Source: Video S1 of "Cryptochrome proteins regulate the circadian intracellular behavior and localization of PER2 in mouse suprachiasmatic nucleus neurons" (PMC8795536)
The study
The authors image endogenous PER2, tagged with the fluorescent protein Venus in knock-in mice, in organotypic slices of the SCN, the brain's master circadian clock. They use fluorescence recovery after photobleaching (FRAP) to measure PER2 mobility within and between nucleus and cytoplasm, in slices with or without CRY proteins.

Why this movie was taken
It is an example of whole-nucleus FRAP in a wild-type slice (CRYs present) at circadian time 12. Green is PER2::Venus fluorescence. There is one panel, with circular regions visible on black: "FRAP Nuc." (the bleached nucleus), "Cyto." (cytoplasm), "Control" and "BG" (the last two are not explained in the text; probably an unbleached reference and background). The label "Post-Bleach" is printed on frames after bleaching. Frame interval, duration and scale are not given. A matching file shows a slice lacking CRY1 and CRY2.

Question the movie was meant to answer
After the whole nucleus is bleached, does PER2::Venus fluorescence in it change over time, and by how much, compared with the other regions?

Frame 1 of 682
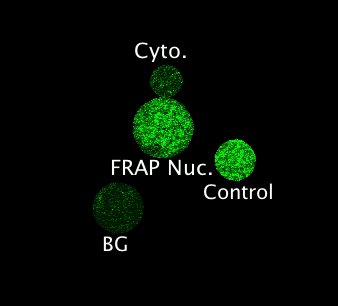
An SCN neuron is holding most of its PER2 in the nucleus, as expected at circadian time 12, when PER2 is known to be near its daily peak in the SCN. PER2 is made in the cytoplasm, carries signals for both nuclear import and export, and binds CRY proteins. In the nucleus, PER-CRY complexes repress CLOCK-BMAL1, closing the feedback loop that times the clock. CRY binding is also known to stabilise PER2 and favour its nuclear retention.

Before bleaching, PER2::Venus is far stronger in the target nucleus than in the adjoining cytoplasm, which rises only modestly above background. The protein is spread through the nucleus, and the fine speckle is mostly detector noise rather than evidence of PER2 foci. A weaker patch at the lower rim could be nucleolus, or cytoplasm caught inside the sampled circle. The control region is also bright, so it is probably another PER2-rich nucleus. The circles are scan regions, not cell outlines.

Bleaching will destroy Venus fluorescence without removing PER2. Because the whole nuclear pool is targeted, mixing within the nucleus cannot fully restore it; recovery should mainly report import of unbleached PER2 from a small cytoplasmic pool.

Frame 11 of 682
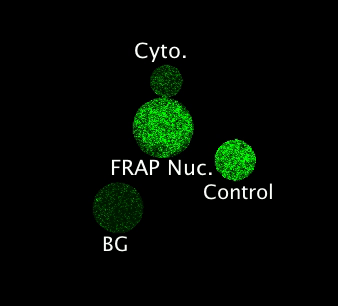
PER2 stays at steady state in this neuron: the nucleus remains much richer in PER2::Venus than the cytoplasm, and the unbleached control region holds its level too. No bleach has happened yet. A steady ratio does not mean the molecules are still, because import balanced by export, and synthesis by degradation, would look the same. Bleaching is needed to separate exchange from retention.

The stable signal also shows that scanning is destroying little Venus so far, so this is a usable baseline for the coming loss and any recovery. The bright grains rearrange from frame to frame, which supports reading them as noise rather than PER2 foci. The weaker zone at the nucleus's lower rim persists, so it probably reflects real structure, with nucleolus or cytoplasm at the nuclear edge both still possible.

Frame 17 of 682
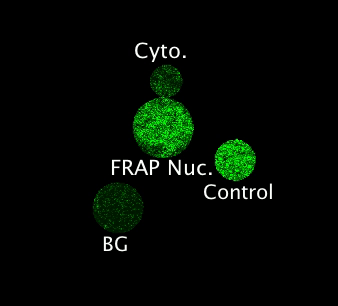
The neuron's PER2 distribution has not visibly changed: the nucleus is still rich in PER2::Venus, the cytoplasm still sits only modestly above background, and the control region is as bright as before to within a few percent. Bleaching has still not happened, so the frames extend the baseline but cannot yet say whether nuclear PER2 is held in place or is steadily exchanging with the cytoplasm.

The PER2-poor zone low on one side of the nucleus looks sharper here, but taken over all frames so far it keeps the same depth, about a third of the signal in the nuclear centre, and it runs out to the edge of the sampled circle without a PER2-rich rim outside it. That leans toward cytoplasm at the nuclear border over an enclosed nucleolus, although a nucleolus pressed against the border would look similar. The cytoplasm also looks uneven, with less signal on one side, but this is too close to the grain-level flicker to count as PER2 redistributing.

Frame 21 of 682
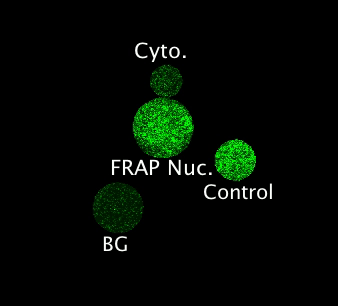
The neuron is still keeping PER2 concentrated in its nucleus, with no visible net movement between compartments. PER2::Venus remains strong in the target nucleus, low in the cytoplasm and steady to within a few percent in the control region, and no bleach has happened yet. Any import and export under way must therefore be close to balanced over these few frames, and the baseline still cannot show how fast individual PER2 molecules exchange.

The PER2-poor zone low in the nucleus has a softer outline in this frame, but its depth and position have not changed beyond flicker, so it is probably real structure at the nuclear border. The lopsided cytoplasmic signal has evened out, which supports treating it as flicker rather than redistribution of PER2.

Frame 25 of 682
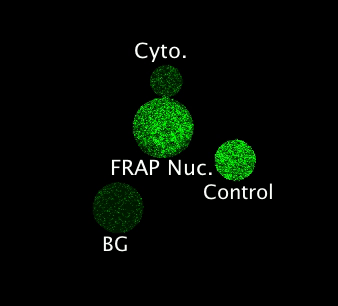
The neuron is still holding its PER2 in the nucleus, with no visible net shift between compartments. PER2::Venus stays strong in the target nucleus and low in the cytoplasm, and the bleach has not yet come. The nucleus and the control region may both be a few percent below their opening level, as slow loss of Venus to scanning would produce. The baseline therefore still fits either slow turnover of a retained nuclear pool or faster, balanced import and export.

The weaker zone low in the nucleus lies along the lower margin on one side and reaches the edge of the circle, so the circle probably takes in some PER2-poor cytoplasm or a thinner slice of nucleus. If so, bleaching this circle would also remove a little of the cytoplasmic fluorescence. The brighter clumps inside the nucleus have rearranged again, so they still give no evidence of stable PER2 foci.

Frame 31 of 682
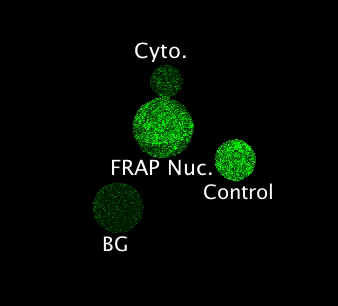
The neuron still keeps most of its PER2 in the nucleus, and no bleach has happened yet. PER2::Venus has slipped slightly in both the target nucleus and the control region, by roughly 5 to 10% since the first frames. Loss in two separate regions points to Venus being used up by scanning rather than to PER2 leaving this nucleus, and the ratio between nucleus and cytoplasm shows no clear shift. The exchange rate remains unmeasured.

PER2 drops off near the nucleus's lower margin on one side, leaving a weaker strip that reaches the edge of the scanned circle. The strip is probably PER2-poor cytoplasm, or a thin slice of nucleus overlying it. Signal is also slightly stronger where the nuclear circle meets the cytoplasmic one, but this is close to frame-to-frame flicker and is not evidence of PER2 export.

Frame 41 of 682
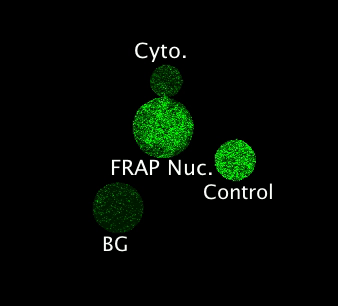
The neuron is still holding PER2 mostly in its nucleus, and no bleach has happened. PER2::Venus in the target nucleus and in the control region is about 6% below its opening level in both, with the nucleus-to-cytoplasm ratio unchanged within noise. The shared loss fits scanning slowly destroying Venus, so there is still no sign of net import, export or degradation of PER2, and still nothing about exchange rate.

The PER2-poor zone low on one side of the nucleus keeps its place and depth, so it is probably real structure at the nuclear border rather than noise. Some signal also reaches the junction with the cytoplasmic circle. The nucleus probably extends slightly into that gap, or light from it spreads there. If so, some nuclear PER2 could lie just outside the bleached circle and later contribute to recovery without crossing the nuclear envelope.

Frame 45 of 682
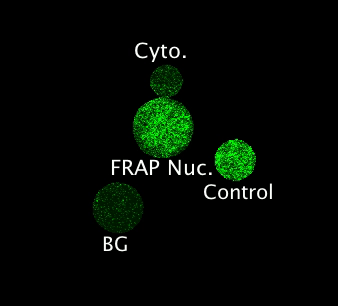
The neuron still holds PER2 mostly in its nucleus, with no bleach yet. PER2::Venus in the target nucleus and the control region stays about 5% below its opening level, and the two continue to keep step, so the slight loss looks like scanning rather than PER2 moving or being degraded. There is still no net import or export to report.

PER2 signal looks thinner along much of the nuclear margin in this frame, but most of that is flicker; the only part that persists is the PER2-poor zone low on one side. The signal where the nuclear and cytoplasmic circles meet rises and falls from frame to frame, as does a slight excess on the nuclear side of the cytoplasm, so neither shows PER2 moving between compartments.

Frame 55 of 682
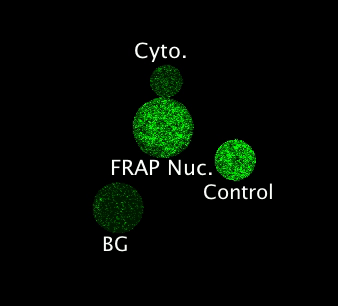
The neuron is still holding its PER2 mostly in the nucleus, with no bleach yet and no visible net movement between compartments. PER2::Venus has now fallen by about 10% since the first frames in both the target nucleus and the control region. Equal loss in two separate places fits Venus being destroyed by scanning, not PER2 being exported or degraded in this neuron, and it means any later recovery must be judged against the control. Import and export still look roughly balanced, and their rates remain unmeasured.

The weaker zone low on one side of the nucleus is still there and could be a PER2-poor edge or a nucleolus lying against it. The middle of the nucleus looks slightly weaker here, as does a small spot in the control region, but neither was there in the previous frame, so neither is evidence of PER2 leaving or of a nucleolus.

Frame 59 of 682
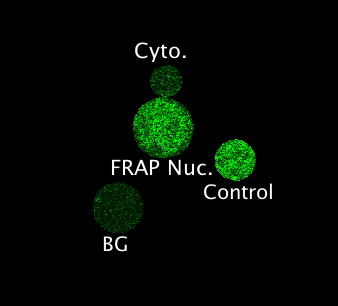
The neuron has not visibly changed how it shares PER2 between its compartments, and the bleach has still not come. PER2::Venus remains strong in the target nucleus and the control region and low in the cytoplasm. Nucleus and control both sit about 10% below their opening level, still in step, so the loss is probably from scanning. The nuclear share is being maintained, whether by slow turnover or by balanced import and export.

The weaker spots in the middle of the nucleus and in the control region have filled in, so they were flicker rather than PER2-free compartments. The PER2-poor zone low on one side of the nucleus remains, which supports real structure there, though a nucleolus at the border and a PER2-poor nuclear edge both remain possible. The cytoplasm is unchanged within its usual flicker.

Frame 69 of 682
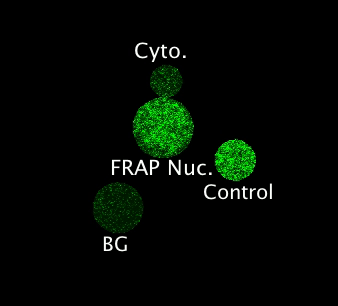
The neuron is still keeping PER2 mostly nuclear, with no bleach yet and no visible net exchange between compartments. PER2::Venus is low in the cytoplasm and strong in the target nucleus and the control region, both of which have lost about 10% since the first frames. Because the two fade together, repeated scanning is the likely cause, and the control can serve as the yardstick for that loss. A sudden drop confined to the target could then be credited to the bleach rather than to gradual fading or PER2 degradation.

The PER2-poor zone low in the nucleus persists and runs out to the margin without a clear PER2-rich rim beneath it. That fits PER2-poor cytoplasm or a thin nuclear flank inside the circle better than an enclosed nucleolus, without settling the matter. Signal where the nuclear and cytoplasmic circles meet comes and goes, so it is not evidence of PER2 crossing the envelope.

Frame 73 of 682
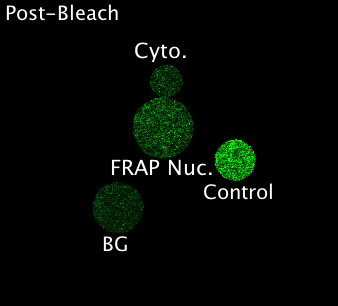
The neuron's nuclear PER2 has just been made mostly dark by the bleach: PER2::Venus in the target nucleus has dropped to about 30% of its level just before, while the control region stays bright. A loss this abrupt and confined to this cell reflects destroyed Venus, not PER2 degradation. The dark PER2 is presumably still there and still able to bind CRY.

The remaining nuclear signal is about two and a half times the cytoplasmic one. It is the same fraction of the former signal in the centre and toward the edge, without a bleached core or bright rim, and the weak zone low on one side persists. It probably combines molecules that escaped bleaching, out-of-focus light and perhaps PER2 that entered before this frame. The even spread fits uniform bleaching or rapid mixing inside the nucleus, and cannot separate them.

The cytoplasm drops too, by roughly a third. Some of its earlier signal may have been stray nuclear light, the bleaching beam may have caught it, or dark and fluorescent PER2 may have exchanged during the bleach. A small unbleached pool remains available for import. The signal between the two circles has fallen as well, so no large nuclear reserve shows just outside the bleached circle. No recovery can be judged yet.

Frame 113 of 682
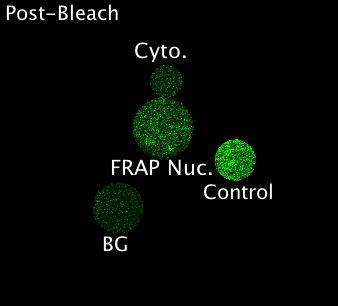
The nucleus is regaining fluorescent PER2. Its PER2::Venus signal climbs from about 30% to 38% of the level just before the bleach while the control region loses about 6% to scanning. Judged against the control, the nucleus goes from about 31% to 43% of its starting share, so nearly a fifth of what the bleach removed is back. The rise is steepest in the first few images and spread through the nucleus. Mixing inside a wholly bleached nucleus would only redistribute dark molecules, so import of unbleached PER2 from the cytoplasm is the likely source.

Two other sources could add to this early phase: nuclear PER2 that lay outside the bleached volume, and Venus recovering from a reversible dark state, an artefact known for GFP-family tags in FRAP (PMC4169462). The cytoplasm may slip a little further, as it would if fluorescent PER2 were imported while dark PER2 was exported, but that change is at the edge of flicker.

The PER2-poor zone low in the nucleus is still there, at the same depth relative to the centre as before bleaching.

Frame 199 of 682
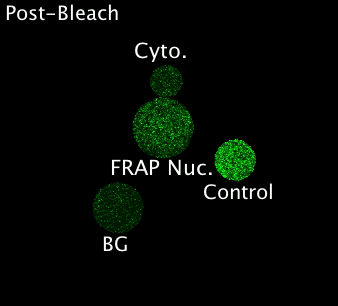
The nucleus keeps the fluorescent PER2 it has regained, but its refilling has slowed sharply. PER2::Venus there stays near 40% of its level just before the bleach, with at most a slight further rise, while the control region drifts down a few percent. Judged against the control, the nucleus averages about 46% of its starting share over this interval, so a slow net gain probably continues beneath the scanning loss.

The cytoplasm shows no further decline. The early rise followed by near-levelling could mean that the small cytoplasmic supply has largely been shared out, or that a quickly exchanging part of the PER2 has equilibrated while the rest is held, probably in CRY-containing complexes. The evidence cannot choose between these, because the cytoplasm sits so close to background that a real loss could be missed.

The clumps inside the nucleus do not last, so they are flicker rather than sites of import. The zone low on one side remains weak and reaches the margin, which fits a PER2-poor edge better than an enclosed nucleolus.

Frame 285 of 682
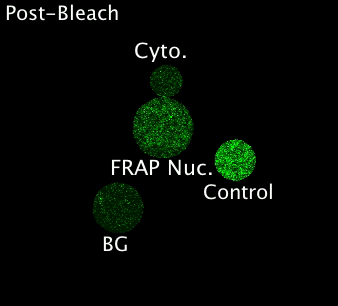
The nucleus has all but stopped gaining fluorescent PER2. Its PER2::Venus signal is flat through this interval at about 40% of the level just before the bleach, while the control region averages about 4% lower than in the previous interval. Judged against the control, the nucleus now holds about 49% of its starting share and has recovered about a quarter of what the bleach removed. Neither import of existing PER2 nor newly made, matured PER2::Venus is adding more than a trickle.

The cytoplasm is unchanged within its flicker. Complete exchange would restore the original nucleus-to-cytoplasm ratio of fluorescent PER2, close to 6 before the bleach; it is now about 3.5 and no longer rising. That could mean some nuclear PER2 is not exchanging, and CRY binding probably contributes, but stray or non-fading light in the faint cytoplasm would lower the ratio in the same way. The CRY-deficient comparison is needed to test the role of CRY.

The weak zone at the lower margin persists. A bright point in the upper nucleus is new in this frame alone, so it is not evidence of a PER2 focus.

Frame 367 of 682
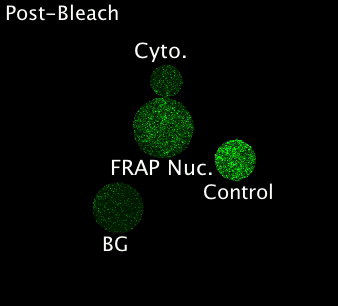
The nucleus now loses fluorescent PER2 signal at the same rate as the unbleached control: PER2::Venus falls by roughly 11 to 12% in both over this interval. Their ratio stays flat, with the nucleus at about 49% of its starting share, so the fall is scanning loss rather than PER2 export or degradation, and there is no net import to detect. The plateau therefore holds once scanning is allowed for.

The cytoplasm recovers from a brief dip to its usual level near background, which is flicker rather than PER2 arriving from the nucleus. The nucleus stands well above it, about three and a half times as bright. A plateau could be set by the limited cytoplasmic supply having been shared out, or by most dark PER2 being retained in the nucleus; both still fit.

The bright point in the upper nucleus is gone, so it was not a stable PER2 focus. The zone at the lower margin remains weak.

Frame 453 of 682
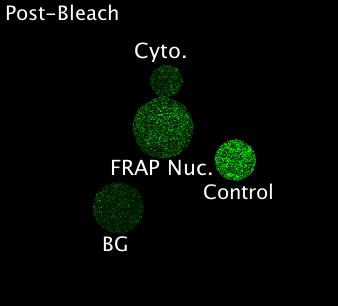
The nucleus regains no further fluorescent PER2 that can be detected here. Its PER2::Venus signal slips slightly, staying well above the cytoplasm but far below the control region, which also ends only slightly lower. Judged against the control, the nucleus holds at about half of its starting share without a trend, so net import has reached or nearly reached a plateau. The cytoplasm stays low without clearly draining further, so retention of part of the nuclear pool and exhaustion of a small cytoplasmic supply both remain possible.

The surviving and imported fluorescent PER2 leaves the same weak zone low on one side of the nucleus as before the bleach. Its signal is close to that of the cytoplasm, and it is open to the margin, which favours PER2-poor cytoplasm at the nuclear border over an enclosed nucleolus. The junction with the cytoplasmic circle stays low on average, and its ups and downs are flicker.

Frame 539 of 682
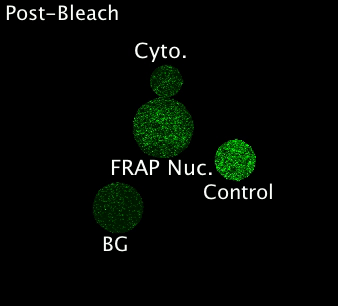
The nucleus holds its fluorescent PER2 while the unbleached control fades. PER2::Venus in the target changes little, but the control region loses about 10% over this interval, so scanning loss in the target is probably being partly offset by a slow trickle of unbleached PER2. The offset is small, a few percent of the starting level, and noise in the control could account for some of it. The nucleus stays at about half of its starting share, far from full recovery.

The cytoplasm remains near background without a further fall. That leaves the nucleus-to-cytoplasm ratio too uncertain to tell whether exchange is nearly complete, with the small supply spent, or limited because part of the nuclear PER2 is retained, probably with help from CRY.

The zone low on one side of the nucleus is weak again and spreads a little further along the edge, which fits a PER2-poor border better than a nucleolus. The small dim patch near the middle appears only at the end, so it is not evidence of a nucleolus.

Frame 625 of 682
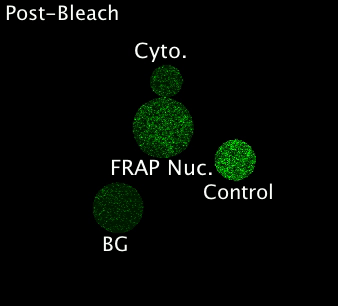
The nucleus gains little or no further fluorescent PER2, and now that most of the recording has passed, it looks as if it will not approach its pre-bleach level within the movie. PER2::Venus in the target nucleus is flat, while the control region fades by about another 6%, leaving it more than a third below its baseline. Judged against the control, the nucleus stands at about 52% of its starting share. Scanning loss has therefore hidden a slow gain since the early recovery, though not a large one.

The cytoplasm stays just above background without a sustained fall. A long plateau like this fits exchange that has already shared out a small cytoplasmic supply. It also fits a nucleus that keeps part of its dark PER2, probably in CRY-containing complexes.

The dim patch near the middle of the nucleus has filled in, so it was flicker. The PER2-poor zone low on one side persists, and reaches somewhat farther around the margin than it did earlier, perhaps because the nucleus has shifted slightly under the fixed circle.

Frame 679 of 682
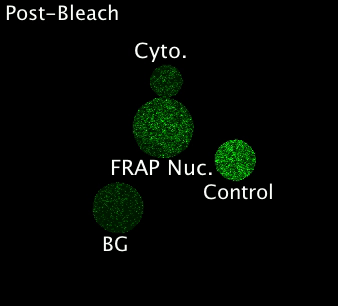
The neuron ends the recording with its bleached nucleus only partly refilled with fluorescent PER2. PER2::Venus there rises marginally in this last interval, close to flicker, while the control region is flat; the cytoplasm ends near background.

Over the whole movie, nuclear fluorescence climbed in the first images after the bleach, from about 30% to 40% of its level just before, then levelled and drifted down to about 36% as scanning faded everything. The control lost about 40% between the first and last frames. Allowing for that, the nucleus went from about 31% to 53% of its starting share, recovering roughly a third of what the bleach removed. That fits import of unbleached PER2 from a small cytoplasmic pool, with some contribution from reversible Venus dimming not excluded. Limited recovery alone does not prove that nuclear PER2 is immobile, since the cytoplasmic supply was small from the start. CRY-dependent retention remains probable, and the CRY-deficient slice is the test.

The weak zone low on one side has kept its place throughout and is open to the margin; a PER2-poor edge is likelier than a nucleolus, which is not excluded.

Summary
SCN neurons make PER2 in the cytoplasm and import it into the nucleus, where PER2-CRY complexes are known to repress CLOCK-BMAL1 and so close the clock's feedback loop. At circadian time 12, this neuron held PER2 mostly in its nucleus, nearly six times brighter than the cytoplasm. From frames 1 to 69, PER2::Venus fell by about 10% in the target nucleus and the control alike, so scanning was slowly destroying Venus while import and export looked balanced.

Between frames 69 and 73, bleaching cut the nuclear signal to about 30%, probably leaving the PER2 itself in place, and the cytoplasm lost roughly a third of its faint signal. From frames 73 to about 113, nuclear fluorescence climbed quickly, then levelled by about frame 200. Afterwards it drifted down with the fading control, so little further PER2 entered. Sharing out of a small cytoplasmic supply and retention of part of the nuclear pool, probably helped by CRY, could each set this plateau. Each image is held for several frames and the true interval is unknown, so rates cannot be given.

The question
Yes, nuclear PER2::Venus changes after bleaching: it recovers partly, and mostly early. Uncorrected, it goes from about 30% of its level just before the bleach at frame 73 to about 40% at frames 114 to 285, and ends near 36%. The control fades steadily and ends about 40% below frame 1. Judged against it, the nucleus goes from about 31% of its starting share at frame 73 to 49% at frames 200 to 285 and 53% at the end. About a quarter of the loss is thus recovered by frames 200 to 285 and roughly a third by the end. The late part depends on the control fading as the target does; the early rise does not.

The cytoplasm drops at the bleach and then stays near background without a detectable trend. Venus returning from a reversible dark state, known for GFP-family tags (PMC4169462), could contribute to the early rise.

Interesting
1. The nucleus shows a PER2-poor zone low on one side throughout, before and after bleaching. It is open to the edge of the circle and close to the cytoplasmic level after the bleach. I am confident it is real, and moderately confident that it is cytoplasm at the nuclear border rather than a nucleolus. DNA and nucleolar markers would tell.

2. The fluorescent PER2 left at frame 73 is the same fraction of the former signal at centre and edge. PER2 may mix quickly within the nucleus; in SCN nuclei, only about 35% of it was immobile in other FRAP work (PMC12218236). Confidence is low here, because uniform bleaching or out-of-focus light gives the same pattern. Bleaching half the nucleus, with a fixed-cell control, would separate these.

3. The cytoplasmic supply could by itself cap recovery. About 27% of PER2 is cytoplasmic in SCN cells (PMC12218236); if so here, complete exchange after a bleach to 31% would bring the nucleus back to only about half, close to what is seen. Against this, the nucleus-to-cytoplasm ratio stays near 3 to 3.5 and does not return to its starting value, unless stray light inflates the cytoplasmic reading. Bleaching the cytoplasm to follow export, fitting both compartments together, and repeating without CRYs would test it.

